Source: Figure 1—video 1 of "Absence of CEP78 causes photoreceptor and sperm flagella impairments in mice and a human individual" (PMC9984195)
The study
The authors made Cep78 knockout mice with CRISPR/Cas9 (exons 2–11 deleted) and examined their retina, male fertility and sperm, alongside a human patient with a CEP78 mutation and cultured cells. Heterozygous littermates (Cep78+/−) serve as the comparison group for the knockouts.

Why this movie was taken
It is the Cep78+/− half of a pair of sperm motility recordings; a separate video shows Cep78−/− sperm. Sperm were collected from shredded cauda epididymis of one side, kept in modified human tubal fluid with 10% fetal bovine serum at 37°C for 7 min, and assessed with an IVOS II computer-assisted sperm analysis system (Hamilton Thorne; its logo is at lower left). Single panel, greyscale, sperm bright on a dark background; no fluorescent marker is described. Frame interval, total duration and scale are not given, and no clock or scale bar is visible in the first and last frames.

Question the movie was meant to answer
Do sperm from Cep78+/− males move, what fraction of them, and do they make forward progress?

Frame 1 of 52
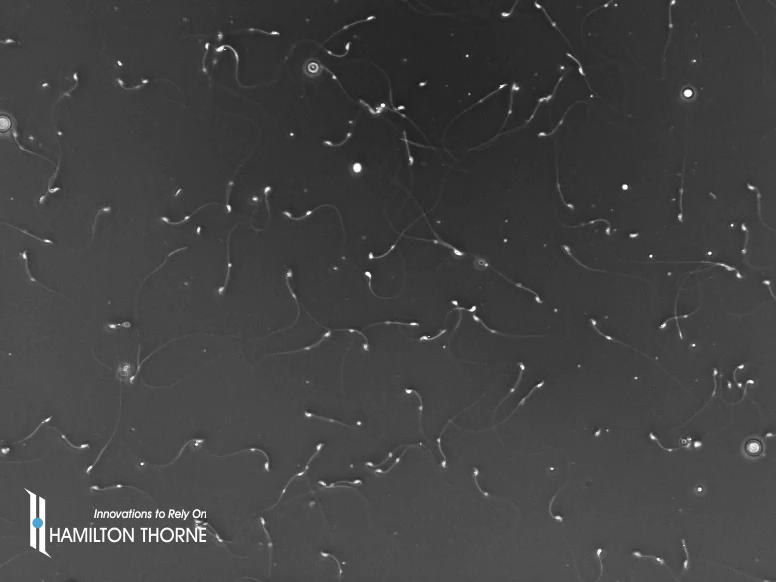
These are mature mouse sperm released from the cauda epididymis, each built to drive a compact head with one long flagellum. The head carries condensed DNA. At the neck the connecting piece anchors the tail; behind it a mitochondria-wrapped midpiece leads into a longer, thinner principal piece. In mouse sperm generally, dynein motors slide the axoneme's microtubule doublets against each other using ATP, and regulated sliding becomes a travelling bend that pushes the cell forward. CEP78 is a centriolar protein. Mature mouse sperm have no recognisable intact centrioles, only remnants in the neck (PMC10862134), so losing CEP78 would probably act earlier, while the flagellum is being built. These heterozygotes keep one working copy, and the recording asks what fraction of their sperm move and make headway.

At the start, the population is well dispersed, and most cells have a bright head joined to a long, continuous tail that fades toward its tip. Many also carry a bright bead partway along the tail, probably a cytoplasmic droplet near the end of the midpiece, a common remnant in cauda sperm. Flagella range from nearly straight to C- and S-shaped, as expected if cells were caught at different beat phases, but immotile tails can also be bent. A few tails cross or share contacts, which could hinder swimming. One frame cannot establish motility; displacement will.

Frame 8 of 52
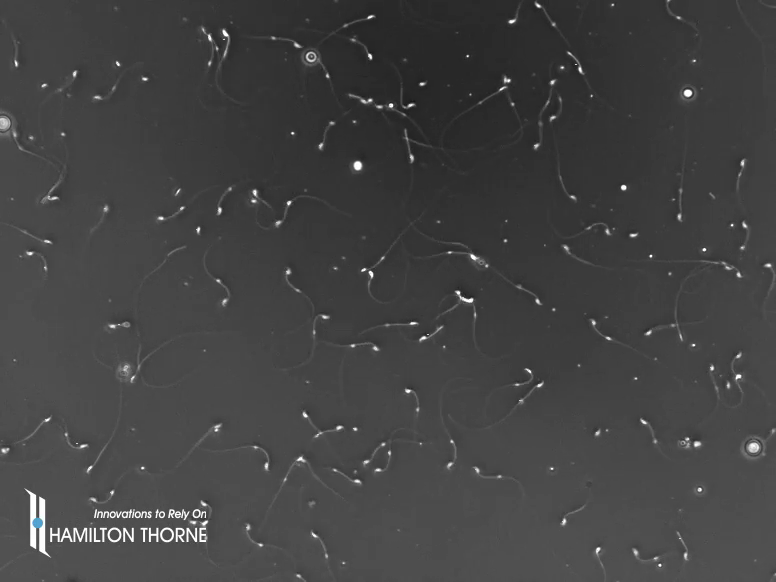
Many of these heterozygous sperm are actively beating, and some make headway, so dynein-driven sliding in their axonemes is producing working bends. One sperm in the upper field advances several head lengths toward the round body, its tail trailing behind. Another, in the lower field, moves head-first on a gently curved path. Other cells mostly reverse their curvature: their heads swing from side to side as the midpiece bends one way and then the other, with less net advance. That swing is the expected recoil when a flagellum pushes sideways on fluid.

A substantial minority hardly change. Several straight-tailed sperm and one C-shaped sperm hold their shape and position while neighbours beat, which rules out drift of the whole field as the cause of movement and shows that a curved tail alone is not evidence of motility. These may be dead, damaged or stuck to the glass. Where heads and tails touch, some cells beat without getting away, so contact probably limits their progress. The interval is too short for a reliable progressive fraction.

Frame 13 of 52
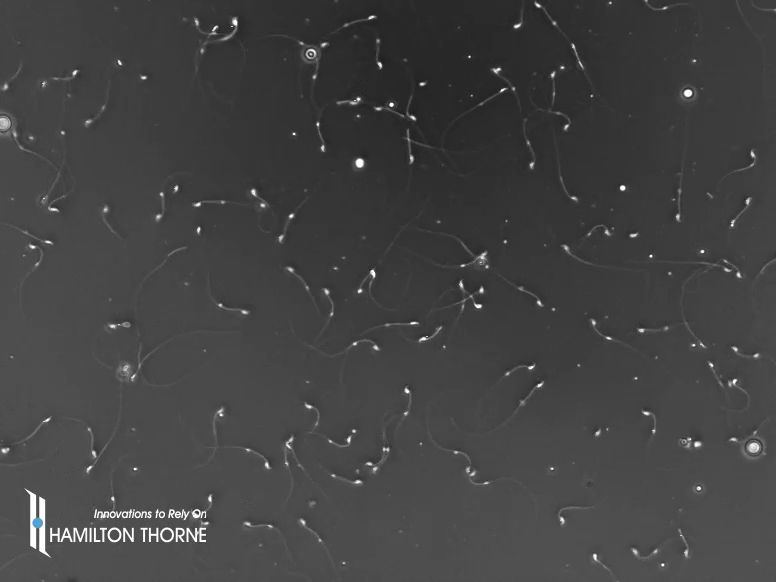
The motile heterozygous sperm are repeating a beat cycle, which is better evidence of a working axoneme than a single change of shape. Near the centre, one sperm hooks its head to one side, straightens, then returns to almost the same hook with its head slightly farther forward. A cell to its left also repeats its S-shape as it advances, swinging its head from side to side. Each beat therefore brings only a small net gain. Beat frequency can't be read here, since the frame interval is unknown and sampling may be sparse.

A sperm in the lower field swims head-first into a neighbour's head. Paired or crossed cells nearby keep flexing without leaving, probably because contact or sticking to the glass absorbs their thrust; that points to tethering rather than a failed motor. Several straight-tailed sperm, and the looped tail by the granular round body, remain still, so the motile and immotile groups persist.

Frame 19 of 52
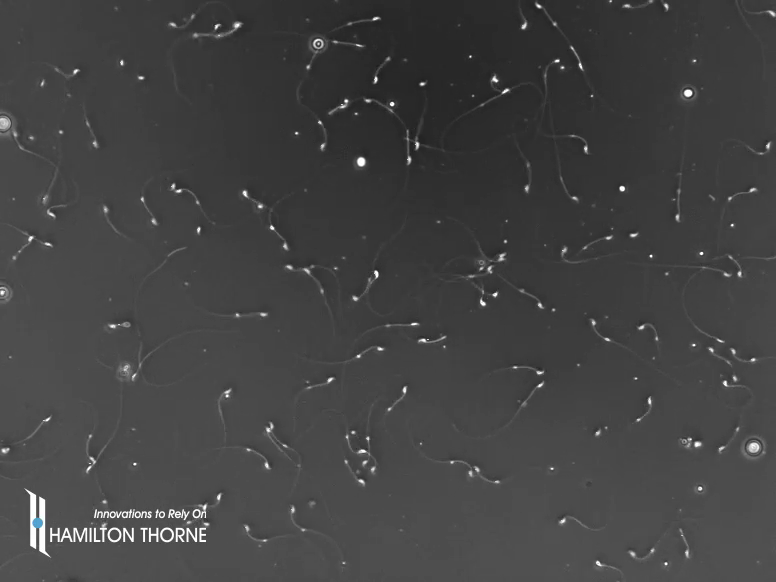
The motile heterozygous sperm are turning repeated beats into sustained headway. The clearest is the sperm that was nearing the round body in the upper field: it has swum past, tail trailing. The round body itself has moved more than a head length since frame 13, while several other round bodies stay exactly in place. A second sperm explains this better than the passing one: its head end stays joined to the body while its midpiece swings from one side of it to the other, so it is probably pushing the body as cargo. Two other sperm, left of centre and in the lower field, gain a few head lengths, swinging their heads between curved and straighter postures. Their net path is progressive even though some beats briefly pull the head back.

Working flagella do not guarantee equal progress. The hook-and-straighten sperm near the centre keeps cycling but gains less than a head length, while another swims up against a neighbour's midpiece. A sharply folded sperm in the upper field pivots and drifts without unfolding; such hairpins can form at the droplet, though the cause isn't visible here. Several straight-tailed cells remain rigid. So this population contains progressive, beating-in-place and immotile sperm, and beating alone would overstate forward motility.

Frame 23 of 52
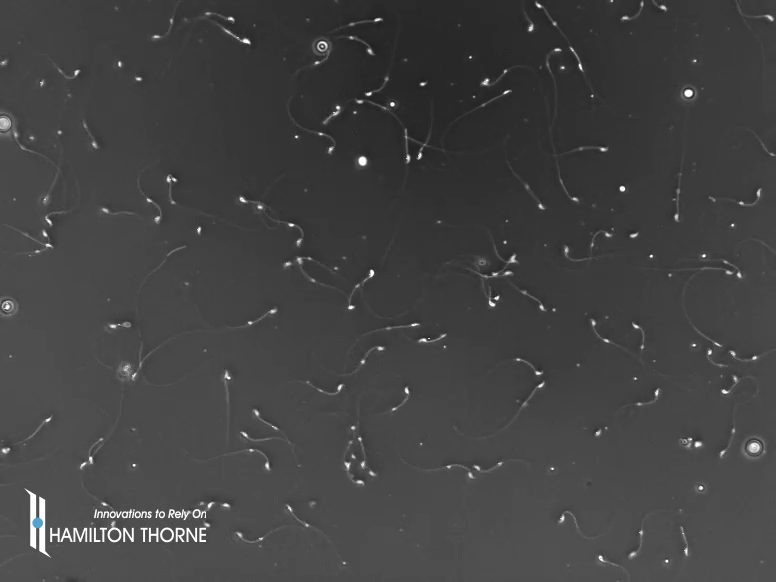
The progressive sperm are swimming by small steps, each gained over a beat, with the head swinging to opposite sides as the flagellum reverses its bend. Right of the upper centre, one cell alternates between a hooked and a straighter front end while its head moves steadily away from the tail tip. A cell below the upper round body does the same as it comes up to a C-shaped sperm. That C-shaped sperm is no longer still: it has begun to slide slowly head-first along its own arc without reversing its bend, so it is either being pulled or driven by tail movement too faint to see. The alternation of the swimmers is almost frame by frame, so sampling is probably too sparse to give beat frequency.

Left of centre, another sperm straightens from a hook and advances head-first. The cell that passed the round body keeps beating but hooks to one side and gains only about a head length. The sperm joined to the body keeps bending its midpiece beneath it, so that attached cell, rather than the departing one, is probably what moves the body.

Near the centre, several heads and tails gathered at a granular body flex without dispersing. Their motors evidently work, so tethering probably limits them. The rigid cells remain still; the heterozygous population keeps its mixture of progressive, non-progressive and immotile sperm.

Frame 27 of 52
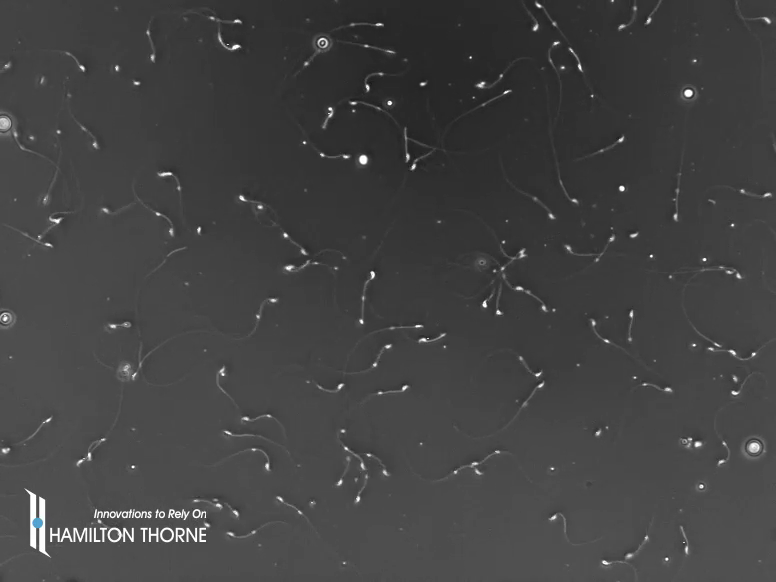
Linked sperm are beating independently, so their flagella clearly work even though the group gains little ground. In the lower field, several tails meet at one point while their heads, bunched together before, now splay outward on separate arcs. The group by the granular body does the same, with two heads alternately closing and opening around a shared crossing. Sticking or entanglement along the tails would explain this, because each cell keeps its own bend but pulls against its neighbours.

Unattached cells convert the same beating into progress. Below the upper round body, the advancing sperm has reached a bright particle; another, right of upper centre, swings its head across as it moves on, and two neighbours left of the linked group advance side by side.

One upright, straight-tailed cell near that pair now hooks and bends, so a straight posture alone doesn't mark an immotile sperm. Several straight cells still hold position, but the C-shaped cell keeps creeping head-first, by about half a head length since frame 23, with its curve unchanged. Near the centre, the hook-and-straighten sperm now makes headway of between one and two head lengths, sliding along the neighbour it lies against.

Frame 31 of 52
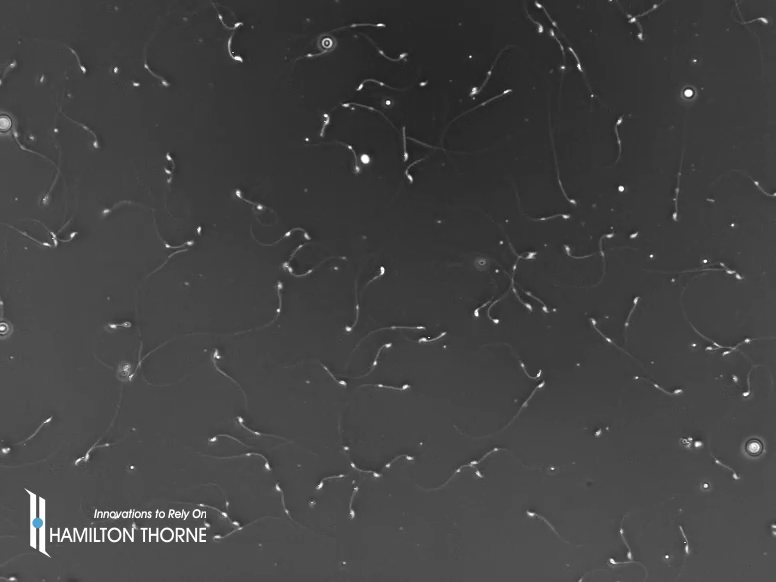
The tethered groups are opening out as each flagellum pulls its own head away from the shared tails. In the lower group, the outer heads move apart to opposite sides while a middle one swims downward, each still flexing; several heads near the granular body also spread. This supports tethering over failed motors, though whether the tails have come free can't be seen.

Near the centre, what looked like one shaft with a head at each end resolves into two sperm sliding past each other. Their heads separate steadily as their midpieces disengage, so contact here is temporary. Left of the lower group, neighbouring sperm also gain ground, one upward and another outward to its left.

Just above the group, another sperm repeatedly hooks and straightens with its head in nearly the same place, so its beat cycle works but gives little net thrust or is held back. The sperm at the bright particle hooks beside it rather than swimming past. The upright straight sperm beneath the round body at upper right remains still.

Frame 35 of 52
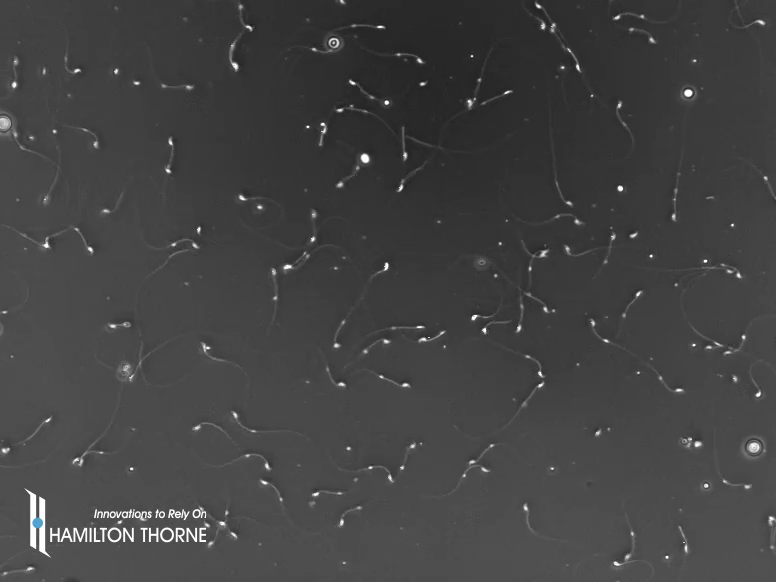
Loosely entangled sperm are now swimming themselves apart, so their own thrust can break some contacts. In the lower group, the midpieces no longer meet at one point and each cell flexes on its own, though the faint tail tips can't be followed. A crossed pair near the upper right edge also parts, its heads moving in opposite directions. Near the centre, the lower of the two sliding sperm supplies most of the separation. The group once gathered at the granular body has pulled clear of it and is dividing: two heads move off together to one side, while a double head, probably two sperm joined head to head, moves off to the other.

Other contacts hold. Some tails from that group still cross a long, motionless sperm beside the granular body. Left of centre, one sperm's midpiece swings through different arcs while its head stays put, probably stuck by the head, whereas a neighbour unhooks and advances away from it.

The sperm at the bright particle swings its head from side to side and begins to pass, so that obstacle only delayed it. The rigid, straight-tailed cells still don't move.

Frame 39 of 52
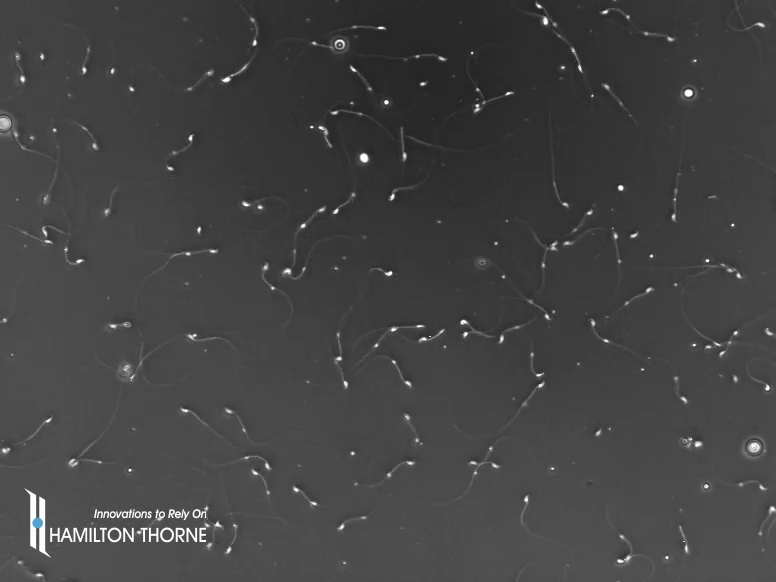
Free sperm keep turning each beat into headway, while attached ones spend the same beating on pivoting. The sperm delayed at the bright particle has now cleared it, swinging its head from side to side as it gains a few small steps and comes nearly head to head with another cell. Two sperm from the loosened lower group swim on, one upward and one to the right, while a pair to the left of it advances the opposite way, side by side.

The sperm held by its head left of centre strengthens the case for sticking: its midpiece goes from a U-bend to nearly straight and back to a U-bend around an almost fixed head. Another motile cell, above the lower group, similarly swings its midpiece while its head stays against the head of a long, motionless sperm, so an immotile cell can perhaps act as an anchor.

Of the two sperm that slid apart near the centre, the lower one swims on, while the upper one bends with little gain. Several straight-tailed cells remain still.

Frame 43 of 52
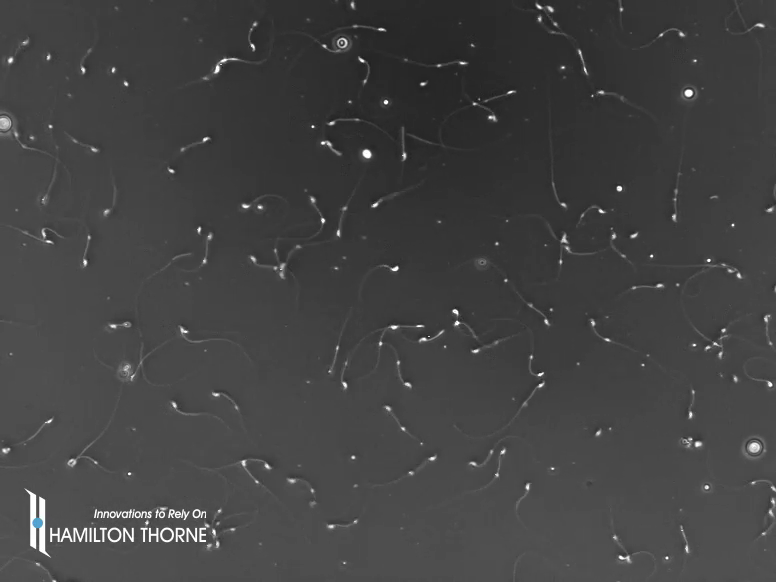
Free sperm keep making headway, and an encounter between two of them shows that contact need not trap motile cells. The sperm that had cleared the bright particle and its head-to-head partner now pass side by side in opposite directions. Each flexes its midpiece as it gains ground, so their heads did not stick. The cell that swam past the upper round body has also gone on steadily and is now several head lengths beyond it, and a neighbouring pair in the lower left field moves forward in step.

The head-anchored sperm left of centre repeats its U-bend and straightening around a nearly fixed head. The neighbour beside it creeps away head-first, again pointing to sticking rather than a failed motor.

The C-shaped sperm, which has been sliding head-first along its arc since about frame 14, now shifts sideways as well, and the hairpin sperm just ahead of it moves and pivots with it. Neither reverses its bend, so they are probably being pushed or dragged; the tail of a sperm swimming away passes close to both. Several straight-tailed sperm still don't move, so the mixed population persists.

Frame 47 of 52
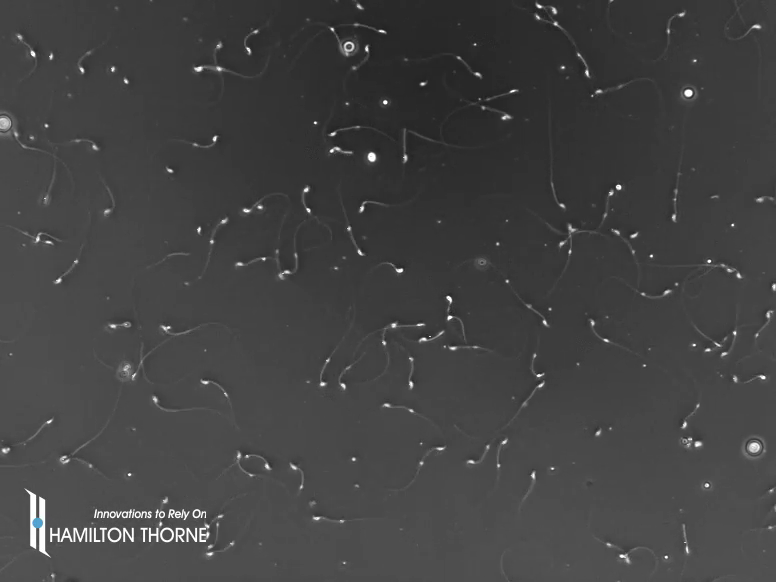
Two sperm that met head to head have now separated as each keeps beating, which supports the view that free motile cells can pass without sticking. The one that had cleared the bright particle swings its head across and back while advancing. Its former partner moves the other way more slowly, alternately hooking left and right. The pair in the lower left field also gains ground, bend by bend.

Left of centre, the head-anchored sperm repeats its U-bend and straightening around the same point, while its neighbour keeps creeping away head-first. The sperm once gathered at the granular body have dispersed to both sides of it. To its right, the double head, probably two sperm joined head to head, now forms a star with a neighbour whose own head pushes through between the crossing tails, so some contacts persist despite working motors.

The C-shaped cell keeps shifting sideways by about a head length without reversing its bend, and the hairpin sperm again moves near it. A bright round body edges the same way, but small particles just above them hardly move, so any flow must be very local; a pull or push from neighbouring tails remains at least as likely. Several straight-tailed sperm remain still.

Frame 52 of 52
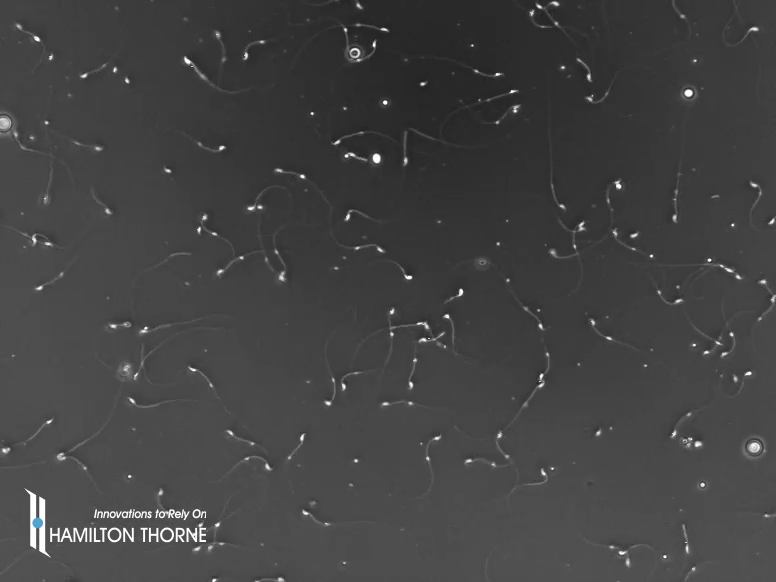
The free sperm are still gaining ground at the end of the recording, so their flagella sustained repeated, propulsive beats throughout it. Left of the C-shaped cell, two sperm keep moving apart in opposite directions, their heads swinging from side to side nearly frame by frame. A third nearby advances the same way. At upper left, a crossed pair has parted as one cell swims upward, another contact broken by the sperm's own thrust.

Much of this progress has been curved. The neighbour creeping away from the head-anchored sperm has turned through most of a loop, and a cell on the right has turned through about half a circle the opposite way. Mouse sperm that do not roll swim in circles set by their asymmetric beat, in either direction depending on which side of the head faces up (PMC4354980), so these cells are probably rolling little.

The head-anchored sperm still flexes around its fixed point. The former granular-body group stays scattered, although the double head still has tails crossing it. The C-shaped cell again drifts without reversing its bend. The long straight cells stay still, and the hairpin sperm stays folded as it drifts.

Thus many Cep78+/− sperm move and a good share progress, while attachment hides the swimming capacity of others. An exact fraction needs cell-by-cell tracking, and any effect of losing CEP78 needs the knockout recording.

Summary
Each sperm drives a condensed head with one flagellum, anchored at the neck by the connecting piece. In mouse sperm generally, ATP-powered dynein slides the axonemal doublets, and regulated sliding makes travelling bends. No clock is shown, so times are frame numbers.

Frame 1 showed posture only. By frames 8–13 many heterozygous sperm were reversing or repeating their bends while neighbours stayed still, so whole-field drift does not explain the movement. From frame 19 free cells gained ground in small steps, their heads swinging from side to side, and this continued to frame 52. Many paths were curved, and some cells turned through half a circle or more. Some motile cells pivoted around a fixed head or tangled with others, and one sperm joined to a round body probably pushed it several head lengths. Around frames 31–35 several tangled cells swam apart, including the group at the granular body, and by frame 47 two sperm that had met head to head had passed each other. A rigid minority persisted; a C-shaped cell and a hairpin-bent cell kept their bends but drifted from place to place.

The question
The movie answers the question partly. Cep78+/− sperm clearly move: repeated bend cycles appear by frames 8–13 and continue to frame 52. Many make forward progress, as shown by free cells advancing in frames 19–27 and 39–52, although curved paths make their net gain smaller than the distance swum. Only about one in five bright spots (heads, droplets and debris together) stays in place through most of the recording, so well over half of the sperm are probably motile; this is not a count of cells. In the paired Cep78−/− recording nearly all spots stay in place by the same measure. Sperm enter and leave, tails overlap, and attached cells beat without advancing, so motile and progressive fractions differ and both need tracking. Without a frame interval or scale, speed and beat frequency cannot be obtained; attached cells repeat their bends about every three frames, close to the sampling limit. One recording cannot represent all heterozygous or all knockout males.

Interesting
1. Some sperm beat vigorously around a nearly fixed head, notably one left of centre, throughout the recording. Head adhesion probably hides their swimming ability; I am fairly confident they are tethered, less so about the cause. Reversible tethering is known in mouse sperm (PMC4354980). Non-stick chambers or gentle flow should release them, and head-fixed beating could then be scored separately from progression.

2. One sperm keeps a sharp hairpin in its tail (frames 19–52) while it drifts and pivots, and many cells carry a bead that is probably a cytoplasmic droplet. The fold may sit at the midpiece end, reflecting poor volume regulation, incomplete epididymal maturation (hairpins are described in sperm lacking the maturation protein TMEM225, PMC10875271) or handling damage. Confidence is low. Changing osmolality, staining the droplet and annulus, and comparing gentler collection would test this.

3. Several sperm repeatedly hook and straighten with little gain, one of them with its head held in place from start to finish. This could be an asymmetric beat, perhaps calcium-dependent, or mechanical restraint. Confidence is low, as sampling looks sparse. High-speed imaging with calcium reporters, with and without external calcium, would separate these, using free cells only.

